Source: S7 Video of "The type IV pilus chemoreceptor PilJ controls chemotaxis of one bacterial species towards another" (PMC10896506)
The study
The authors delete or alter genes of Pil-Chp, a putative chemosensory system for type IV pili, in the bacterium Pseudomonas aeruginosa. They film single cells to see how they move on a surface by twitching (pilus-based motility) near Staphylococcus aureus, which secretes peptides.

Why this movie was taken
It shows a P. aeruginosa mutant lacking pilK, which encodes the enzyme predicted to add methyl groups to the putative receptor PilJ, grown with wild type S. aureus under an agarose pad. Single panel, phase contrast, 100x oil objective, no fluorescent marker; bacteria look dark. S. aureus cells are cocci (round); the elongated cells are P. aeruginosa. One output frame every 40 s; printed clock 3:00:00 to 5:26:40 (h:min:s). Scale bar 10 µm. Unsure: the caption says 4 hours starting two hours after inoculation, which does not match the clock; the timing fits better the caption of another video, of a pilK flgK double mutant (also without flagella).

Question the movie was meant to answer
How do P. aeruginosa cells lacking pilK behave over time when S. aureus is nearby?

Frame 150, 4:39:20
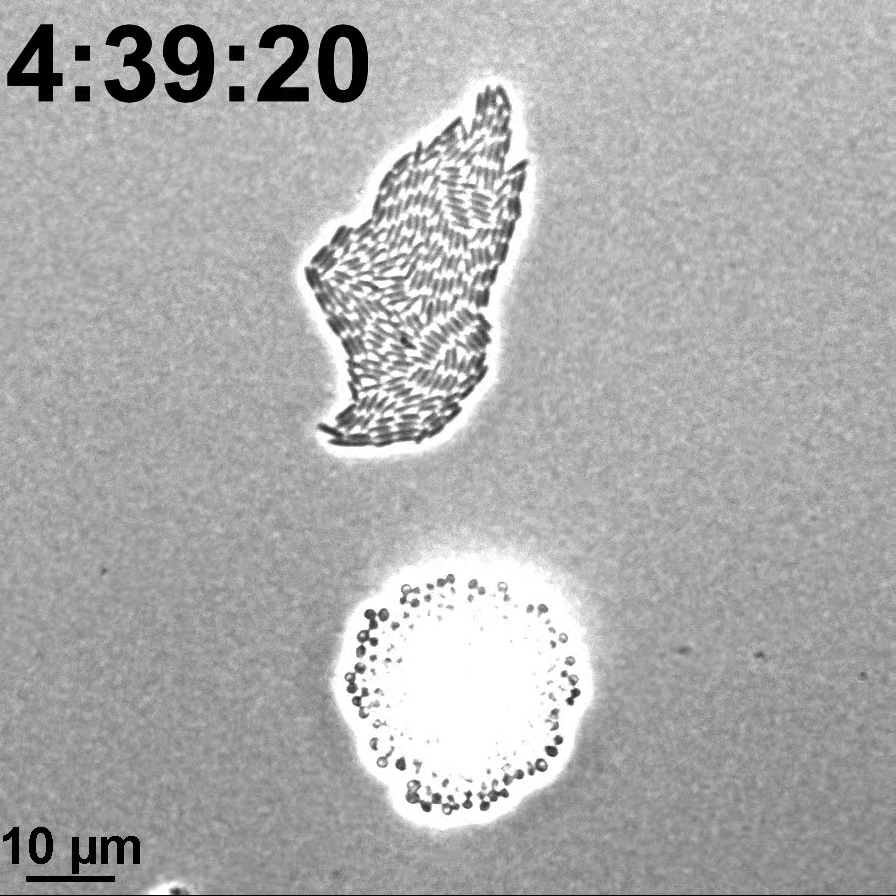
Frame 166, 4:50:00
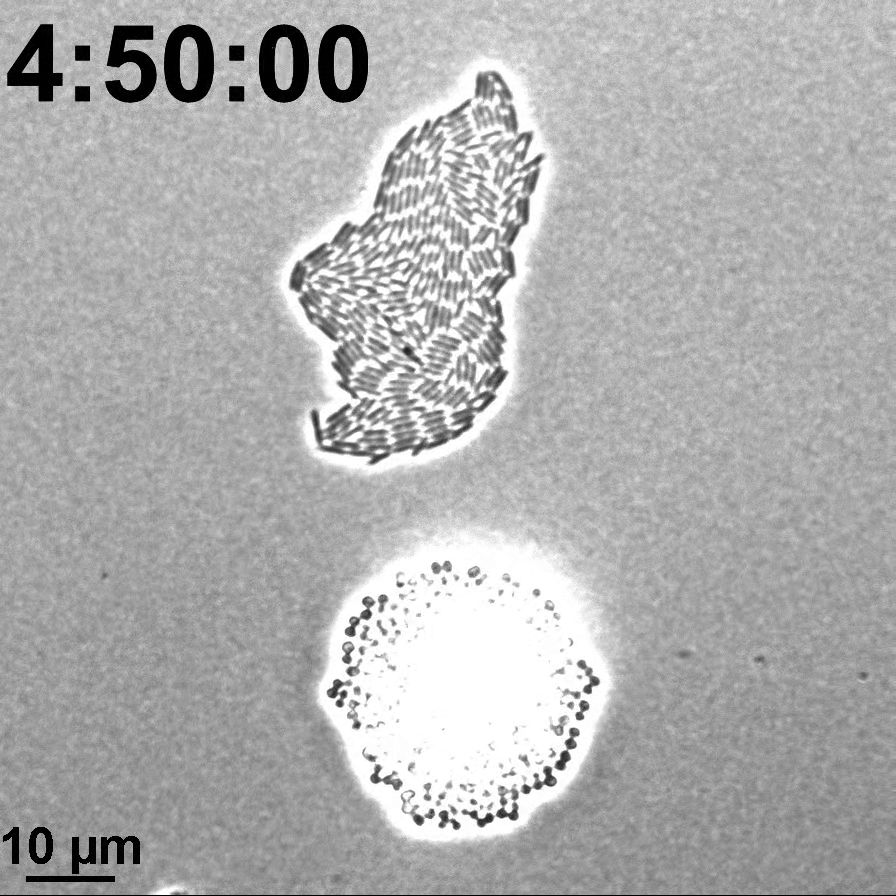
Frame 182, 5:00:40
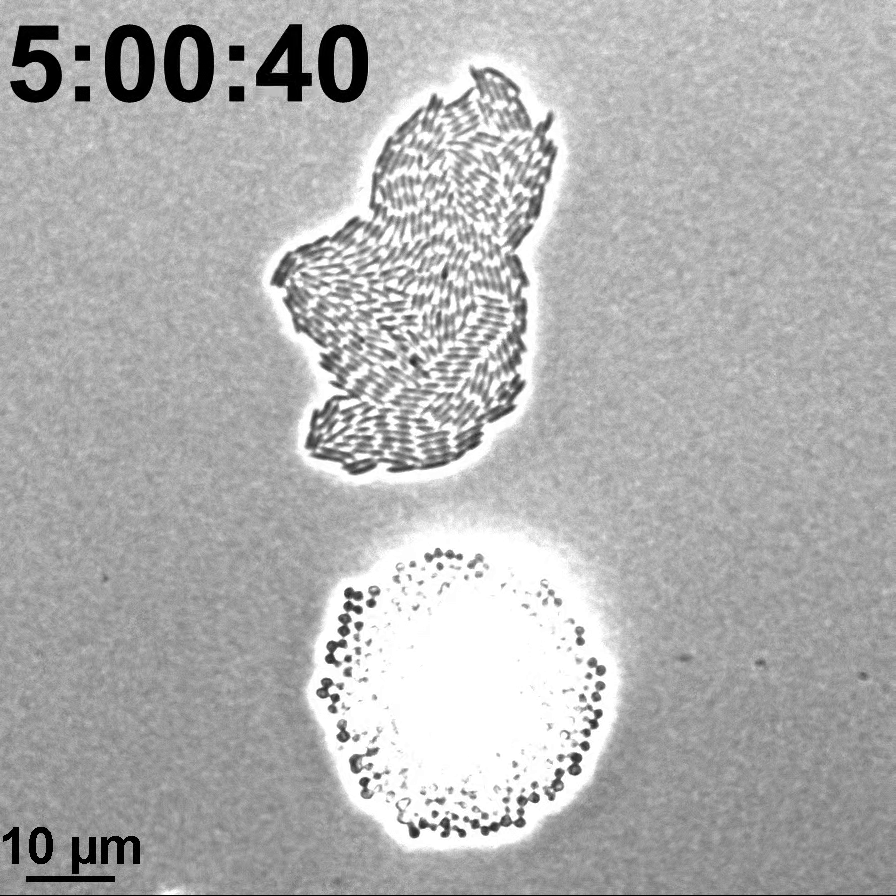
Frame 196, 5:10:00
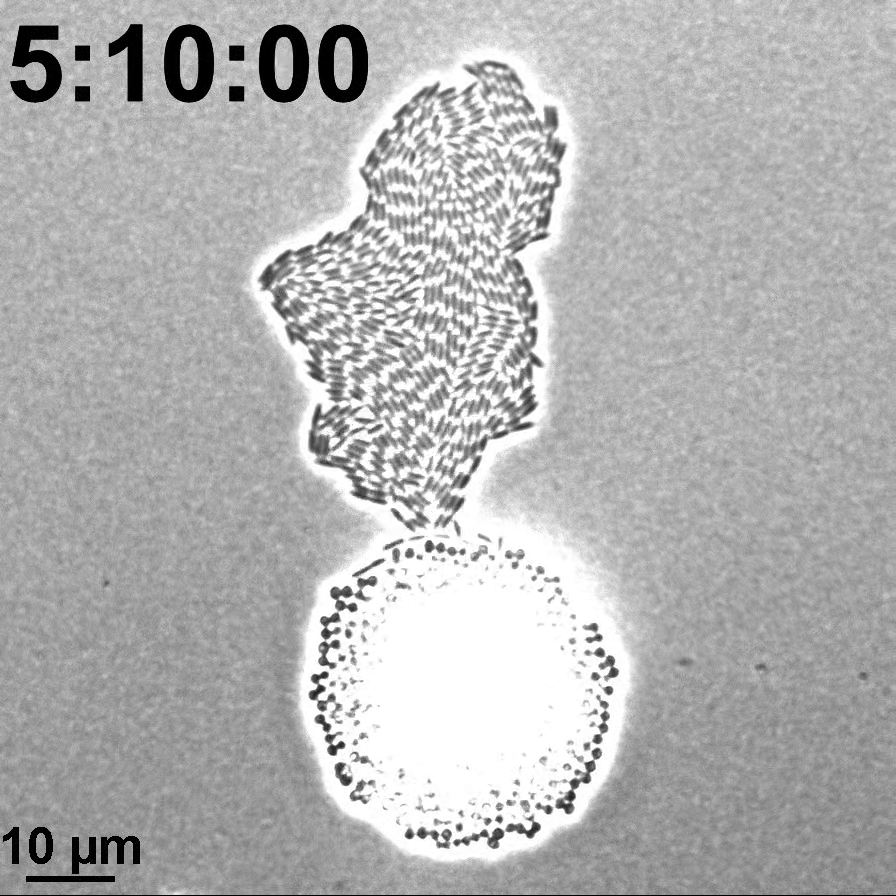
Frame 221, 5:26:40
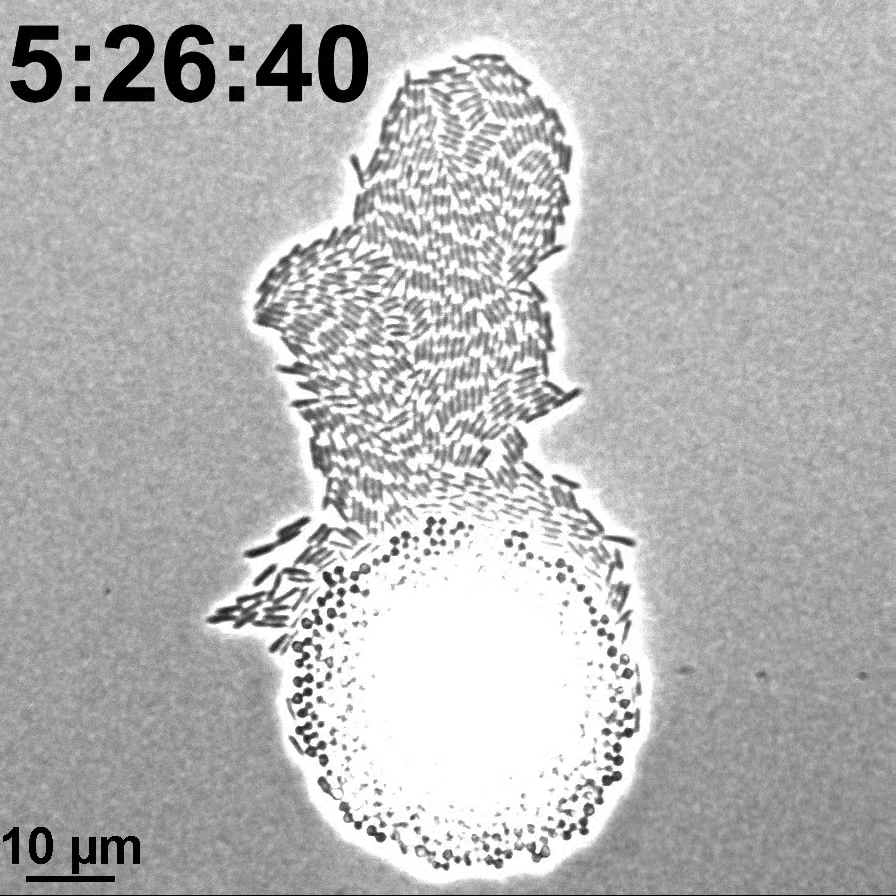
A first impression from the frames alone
Raft tip snaps across the last gap, as if two fluid margins under the agarose had merged. Seen: for two hours the facing edge advances slowly and stays blunt. Between about 5:04 and 5:10 it sharpens into a wedge at the closest point to the cluster, and rods reach the coccal border within one or two 40 s steps. Inference: both colonies lift the agarose, and when their fluid margins meet, flow or pressure release could draw or squeeze rods through. This would look like short-range attraction but need no PilJ signalling. Pilus-driven twitching or short-range peptide sensing are the main alternatives. It matters because arrival at S. aureus could be misread as chemotaxis in any mutant whose raft simply grows close enough.

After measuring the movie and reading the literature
Raft sharpens, then spills along staph rim
In one movie, one slowly growing raft of Pseudomonas rods draws into a point over about six minutes as it nears a Staphylococcus cluster, and within one 40-second frame a rod appears about 9 µm away along the cluster's rim; what drives this is untested.

What could not be tested comes first. Nothing in this movie measures liquid, agarose height or pili, and frames are 40 s apart. The only other raft that meets a cluster in the movies opened, ΔpilJ ΔflgK in S9, shows no burst (0 of 1). So the cause is open, and everything below concerns one event in one raft.

Seen: a P. aeruginosa raft creeps toward a thick S. aureus cluster at an average 0.085 µm/min for two hours. The edge facing the cluster moves at about 0.34 µm/min in frames 180-184 and 0.73 µm/min in 185-194 as it sharpens into a wedge. The sides move about 1 µm in those last six minutes. Between frames 194 and 195 the tip touches the cocci and rods appear on both sides of the rim, one about 9 µm from the previous tip. A rod stays at that spot for about 200 s. Mid-raft correlation drops to 0.42 and 0.19, with flow arrows converging on the neck, while the far end is still. The observation is confirmed, corrected from a snap to an acceleration plus a one- or two-frame burst.

Against reading too much into it: part of the lower raft had already rearranged at 191-192, and similar rearrangements recur later. In ΔpilK without S. aureus, edges jump 1.4 µm per frame at the median, so the jumps before contact need no attraction.

The reader proposed merging fluid margins. The bright zones join one frame before the crossing, and a rod left stationary far along the rim fits a release of growth pressure or liquid into a pocket beside the dome (about 0.40, inference). But the zones are phase halo, the acceleration precedes their joining, cocci do not recoil, and S9 does not repeat it, though that raft had already loosened. Twitching by a raft becoming motile is as likely (about 0.42): rods protrude from other flanks soon after.

The passages read in the source paper do not report it; they describe this class of ΔpilK microcolony as showing no motility. S5 Fig, which shows such microcolonies, was not available to open. The nearest work opened, PMC6910820, has rafts approaching and cells surrounding S. aureus by pili; only the wedge and sudden rim filling are left as new. The raw frames behind this file (1-2 s apart, by the captions) would be the cheapest test: they would show whether rods drift or step.

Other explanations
1. Short-range peptide sensing (about 0.08). For: acceleration mainly on the facing edge. Against: the cluster had been there for hours; no peptide measured.
2. Swimming with flagella in rim liquid (about 0.05). For: swift motion independent of pili is reported in PMC6910820. Against: the clock fits the ΔpilK ΔflgK caption, so flagella may be absent; a rod stays put.
3. Growth fluctuation, or a rod that came from elsewhere (about 0.05). For: in ΔpilK monoculture S5 (one raft, 141 steps) the largest protrusion per 40 s has median 1.4 µm and 99th percentile 3.4 µm, so the pre-contact jumps of 1.2-1.6 µm are ordinary without S. aureus. Against: rods appear on both sides of the rim exactly at contact.

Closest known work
Nearest: PMC6910820 (opened in passages). Same: a raft approaches S. aureus, cells leave it, speed up, surround and enter the colony, using type IV pili. Differs: cells exit singly; no burst through a neck in the passages read. Left as new: the wedge and one-frame rim filling, seen once.
PMC11389416 (opened in passages): ΔpilA grows against the colony without invading. Same geometry; counts against a purely passive mechanism for invasion; no burst in passages read.
PMC11423576 (opened in passages): hydrophilic surfaces promote twitching; no colony contact.
PMC4616241 (not opened): water surface tension restrains B. subtilis colonies until breached; flagellar swarming, one species.
PMC10802355 (not opened): S. aureus surfactants enable flagellar surface motility of P. aeruginosa.

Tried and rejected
Automatic raft masks in the main movie flicker (area 380 to 282 µm², false 8-10 µm protrusions), so main and S5 protrusion distributions are not compared like for like; the tip track was used. The top edge in a check is clipped. One-column gap profile failed, redone in a check. Grid displacement test found no tile above 1 µm in the main movie across the visible burst (one lies at 200-201), so it is insensitive and its nulls do not count. Tile matching lost the lower raft at 195 and found a single tile at 4 µm/min at 196: weak. One protrusion run returned nothing. Halo joining was considered as a sign of fluid contact and rejected as proof.

